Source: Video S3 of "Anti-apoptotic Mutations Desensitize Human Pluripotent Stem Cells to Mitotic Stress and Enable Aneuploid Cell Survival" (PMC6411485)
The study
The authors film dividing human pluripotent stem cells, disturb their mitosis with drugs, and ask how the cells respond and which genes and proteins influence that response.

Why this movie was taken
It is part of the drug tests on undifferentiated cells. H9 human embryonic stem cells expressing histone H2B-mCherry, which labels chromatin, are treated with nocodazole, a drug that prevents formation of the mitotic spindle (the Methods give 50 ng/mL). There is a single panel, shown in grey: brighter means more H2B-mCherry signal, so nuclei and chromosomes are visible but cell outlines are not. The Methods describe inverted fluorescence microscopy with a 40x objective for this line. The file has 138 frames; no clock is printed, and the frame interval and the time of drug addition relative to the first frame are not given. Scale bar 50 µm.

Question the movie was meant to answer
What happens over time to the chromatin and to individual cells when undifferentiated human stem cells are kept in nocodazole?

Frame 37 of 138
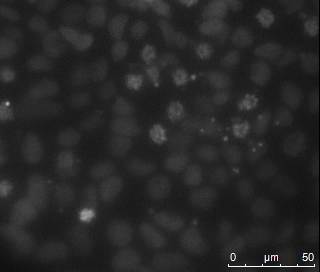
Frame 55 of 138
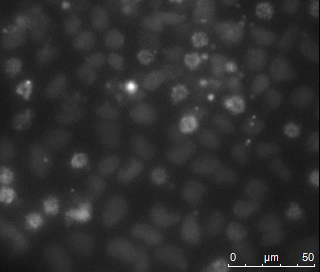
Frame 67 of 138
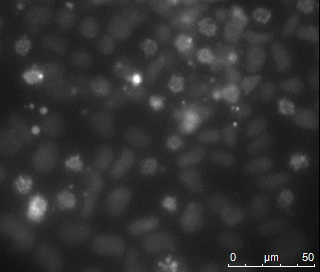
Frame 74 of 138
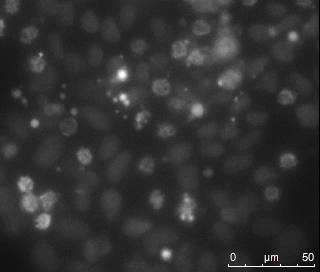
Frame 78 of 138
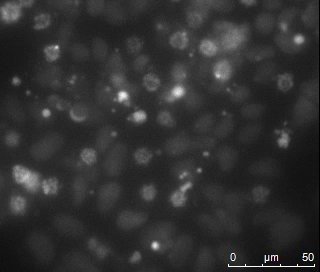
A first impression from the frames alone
Fast deaths cluster beside one another while other arrested cells hold far longer. The frames show one cell condensing near 32-34 and collapsing by 43. A cell just below the resulting ball condenses at 58-60 and fragments by 71, and a third nearby comes into view lumpy at 73 and is a compact wedge by 76 (its earlier history is hidden). Arrested cells elsewhere hold for more than 30 frames. The notes treat death timing as cell-autonomous, but this grouping suggests either related cells sharing a low apoptotic threshold or a local effect of a dying neighbour. With only two well-timed fast deaths, chance remains possible.

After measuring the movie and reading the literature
Three unusually quick cell deaths close together
In one movie of human stem cells blocked in division, three of eighteen timed cells died soon after starting to divide and near one another, but long-lived blocked cells shared the same spot, so shared sensitivity cannot be told from chance.

What cannot be tested comes first. No lineage before the drug and no second treated field are available, so neither kinship nor repeatability can be judged. The general test, whether nearby cells have similar arrest lengths, came out against the idea (r=-0.28, p=0.99), though many lengths are only lower limits.

Cells in nocodazole cannot build a spindle, so they wait with condensed chromosomes and many then die. The first reader noticed that the quickest deaths sit side by side. Three of 18 timed cells in this one movie died fast, two with secure timing. One condenses at frame 33 and collapses at 42. A second condenses at 58 and collapses at 67-68. The third is probably a nucleus that rounds at 72, leaves its place at 73 and is a bright wedge by 76, but the one-frame jump is an inference.

None of the other 15 was seen to die within 20 frames; estimated ends were about 31 to 59, and others were still arrested at up to 83. Shuffling the label "fast" gives nominal p of 0.001 to 0.016 by choice of position, and it survives dropping doubtful cells. The group was picked by eye before testing, so this is suggestive at best. Ring-shaped deaths elsewhere could not be timed and are left out.

The contrast "here fast, elsewhere slow" is too simple. Of six timed cells within 40 µm, three were not fast. One, 17-28 µm from the first corpse, holds from frame 21 to about 104. Another entered mitosis 17 µm from one corpse, later sat 10-20 µm from the third, and held at least 43 frames. An interphase nucleus lay against the first corpse for at least 20 frames. A general killing effect of corpses is therefore unlikely.

Kinship stays open. The first two cells were close at frame 1 with similar brightness, but so was the long-lived neighbour; the third was 48 µm away and dimmer.

The paper's Fig 2F shows one H9 cell of 53 near 50 minutes, mean near 285. At an inferred five minutes per frame our two match it. Fig 2, Figure S1 and the text searched say nothing of position or sisters. Nearest outside work: sisters dying together under TRAIL and paired daughter death in plated ES cells.

Verdict: fast deaths seen, grouping nominal, cause untested. Autonomous variation plus chance 60%, clone 22%, bystander 10%.

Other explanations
1. Shared lineage or a small clone with a low death threshold (about 22%). For: the nominal grouping; D1, N2 and D2 were contiguous with near-equal H2B brightness at frame 1 (44.9-46.5); sister cells share death timing under TRAIL. Against: A2 has the same brightness (44.2), D3 is dimmer (35.8) and began 48 µm from D1; entries were 15-40 frames apart; no linking division was filmed. Untested.
2. Local effect of a dying neighbour (about 10%). For: at entry D2 was 18 µm from the D1 ball, and D3 15-23 µm from D2's corpse. Against: c113 entered 17 µm from A1's corpse and held at least 43 frames; A2 stayed 17-28 µm from D1 and held at least 83; N2 touched the D1 ball in interphase for at least 20 frames. An effect limited to some cells entering mitosis is not excluded.
3. Local medium, crowding or light (about 5%). A2 and c113 in the same patch argue against.
4. Misassigned identity, mainly D3's onset (about 3% for the whole pattern): D1-D2 alone still give p=0.007-0.026. D1 and D2 are followed frame by frame.

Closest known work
Nearest: PMC6411485 (source, opened): same cells, drug and spread of arrest times, one fast outlier among 53; no spatial or lineage analysis in the text searched. PMC4207462 (opened): reviews and models TRAIL data in which recent sisters die nearly together and the likeness fades; same idea of an inherited threshold, different stimulus and cells. PMC4110749 (opened; shares authors with the source): after plating, both daughters of normal human ES cells often die (62% of first divisions); no mitotic drug, low density. PMC4585647 (opened): neighbours matter for hPSC survival at low density. PMC12550545 (opened): review of mitotic duration; passages read have nothing on neighbours. PMC4868679 (Mcl-1 as mitotic death timer) and PMC3780540 (apoptosis triggering death at a distance in flies): abstracts only. Left as new: only the grouping of 3 of 18 fast deaths in one field, cause unknown.

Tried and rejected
Automatic blob tracking swapped identities between touching cells, so durations were read from zoomed sheets with tracks as guides. A possible fourth quick death (nucleus near (187,215), f70-76) was rejected: the bright fragments look like drifting debris and the cell is a rosette at f79. Ring and crescent-shaped dying nuclei at left (f71-80) and lower centre (f92-100) show death elsewhere but have no timed rosette stage, so were not counted; if any were quick mitotic deaths the clustering would weaken. A mottled disc at f67-78 might be N2 but the link is lost. H2B brightness as a kinship marker was uninformative. Distance against arrest length over all cells gave no positive relation. Not possible here: lineage before the drug, repeat treated fields, ablation.

